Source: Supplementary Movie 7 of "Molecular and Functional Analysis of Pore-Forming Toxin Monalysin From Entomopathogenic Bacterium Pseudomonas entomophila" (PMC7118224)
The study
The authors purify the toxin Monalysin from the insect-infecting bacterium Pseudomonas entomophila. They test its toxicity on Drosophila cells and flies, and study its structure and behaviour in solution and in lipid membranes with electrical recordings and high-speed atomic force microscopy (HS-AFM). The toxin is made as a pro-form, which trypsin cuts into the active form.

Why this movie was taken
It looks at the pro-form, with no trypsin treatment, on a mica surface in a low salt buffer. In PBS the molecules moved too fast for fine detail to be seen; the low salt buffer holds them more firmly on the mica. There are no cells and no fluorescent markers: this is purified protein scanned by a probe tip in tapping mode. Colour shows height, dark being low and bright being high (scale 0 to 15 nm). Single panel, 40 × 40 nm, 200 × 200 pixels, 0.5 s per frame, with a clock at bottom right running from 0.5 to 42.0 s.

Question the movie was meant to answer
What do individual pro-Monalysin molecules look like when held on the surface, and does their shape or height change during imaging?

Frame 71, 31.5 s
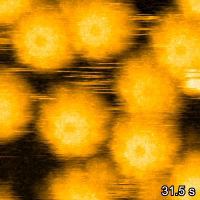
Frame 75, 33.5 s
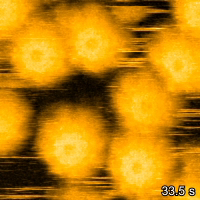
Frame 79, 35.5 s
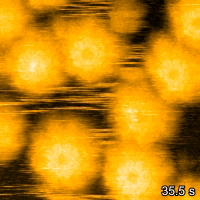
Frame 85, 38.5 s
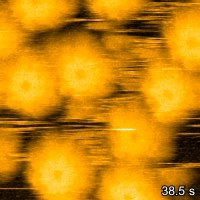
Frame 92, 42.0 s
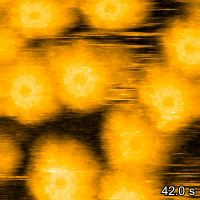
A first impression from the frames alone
Discrete lobes about 7 nm wide dock, move between positions and leave beside anchored assemblies. Frames: a smooth, ringless lobe is distinct at 35.5 s, persists in changing outline at 36.0 and 37.0 s, is broken up by streaks at 38.0 s, then low material appears at different positions at 39.5, 40.5 and 42.0 s. A similar lobe sits by another complex at 21.5 s and is gone by 22.5 s. The repeated size and height of roughly two-thirds of the rings suggest a recurring kind of particle rather than random debris. Inference: subunits or small oligomers may exchange among weak sites at the rims of whole toxin. The background does not describe such a species in low salt. It could instead be contaminating protein, or whole assemblies partly hidden or imaged while mobile.

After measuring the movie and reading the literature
Small particles visit gaps between toxin rings
In one movie, smooth particles much smaller than the toxin rings appeared at four places between them, at one place coming and going over several seconds, but the movie cannot say whether they are toxin subunits or another protein.

What would settle identity is missing: the mass of the small species, a control surface without Monalysin, and a lobe seen leaving or entering a ring. What follows is therefore about existence, not cause.

The movie shows uncleaved Monalysin rings held on mica. Smooth, ringless lobes are real at four sites in this one field. They have rounded edges in both scan directions in unprocessed frames and low line noise, about 3.4-6 units against 15-40 in streaked gaps. One appears at 21.5 s only. Two touch each other at 27.5-28.5 s. One site near the upper pair could be registered: of 19 frames it is empty in 2, cleanly occupied in 9, occupied with streaks in 5, and intermediate in 3. Claimed movement between positions is not supported; peaks span about 2.6 by 2.2 nm at one site.

Eight hand-picked views of these four sites measure 111-129 units against 186-195 for ring crests, about 0.61 of ring height, with diameter 6.0-7.0 nm and volume about 0.14 of a ring. That is near one part in eight, but the aperture tightens the volumes, the tip inflates small objects, and the picks were mine. Unselected detection disagrees with a single class: only 13 of 39 smooth candidates fall at that height, and 23 are taller, mostly one persistent patch.

A small protein adsorbing reversibly is the best reading. Monalysin is plausible because the sample was a single 30 kDa band, but the authors infer strong contacts within octamers, so a contaminant is nearly as likely. A whole ring caught in motion is unlikely for the clean frames. Streak heights could not identify the species, because whole rings moving in PBS also leave low streaks.

None of four other movies repeats it. Only Movie 3, active toxin in low salt, is fine enough to test, and it shows no clean matching set.

The source paper describes whole pro-forms detaching and re-binding, and double rings splitting, but the passages and Figures 4 and 5 that I read show no smaller species. Supplementary Figure 8 shows this experiment and could not be displayed. The movie legend's 0-15 nm scale conflicts with the text's 5 nm rings, so only ratios are safe. HS-AFM of proteasome rings already shows ring splitting and known monomers coming and going. What is left as new is a small, unidentified visitor in the gaps of one field, of modest interest.

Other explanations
1. Contaminating protein or debris, 0.35. For: authors name adsorbed debris in an active-form image; a different compact particle at ring height sits in this field at about 12-27 s; heights of ringless material vary. Against: single-band preparation.
2. Whole ring partly hidden, tilted or imaged while moving, 0.1. For: moving rings are cut into partial shapes in Movies 2 and 3. Against: outlines rounded in both scan axes, low noise, and 9 clean frames at one reduced height at one site.
3. Tip ghost or filtering, 0.05. Against: site goes from 11 to 116 and no lobe sits at a fixed offset beside every ring.
4. Single octamer beside double-stacked rings, 0.05. Against: half the width and no pore seen; text says rings here are about 5 nm.
The remainder is unassigned.

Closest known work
Nearest opened: PMC7118224, same toxin, reports whole pro-forms dissociating and re-binding and double rings splitting. Left as new: smaller-than-ring particles coming and going at gaps, at four sites in one movie, identity unknown. PMC5684232 (opened, passages): HS-AFM of proteasome alpha7 double rings splitting, and added alpha6 monomers repeatedly binding and leaving the ring pore; same technique and kind of dynamics, but a known added protein at the pore. PMC4865846 (opened, passages): lysenin arcs on membrane by AFM as assembly intermediates; differs, arcs on lipid. PMC4933968 (search abstract only, not opened): travelling subunits in alphaB-crystallin exchange, by SANS and mass spectrometry. The Leone et al. Monalysin structure was not found in the searchable set.

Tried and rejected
1. Streak height as identity of the mobile species: 976 runs, median 96, 99th percentile 133, rings about 190. Positive control failed: moving whole rings in Movies 1 and 2 also give low streaks (medians 112 and 98; 1-2% above 0.8 of crest). Dropped.
2. One size class for all lobes: not supported by unselected detection, 13 of 39 smooth candidates in the range. Narrowed to the hand-picked lobes.
3. Movement between sites: not supported.
4. Two-state occupancy: 3 of 19 frames are intermediate.
5. Absolute nanometre heights: caption and text disagree.
6. Repeat in Movie 3: no clean matching set.
7. Viewing Supplementary Figure 8: failed.

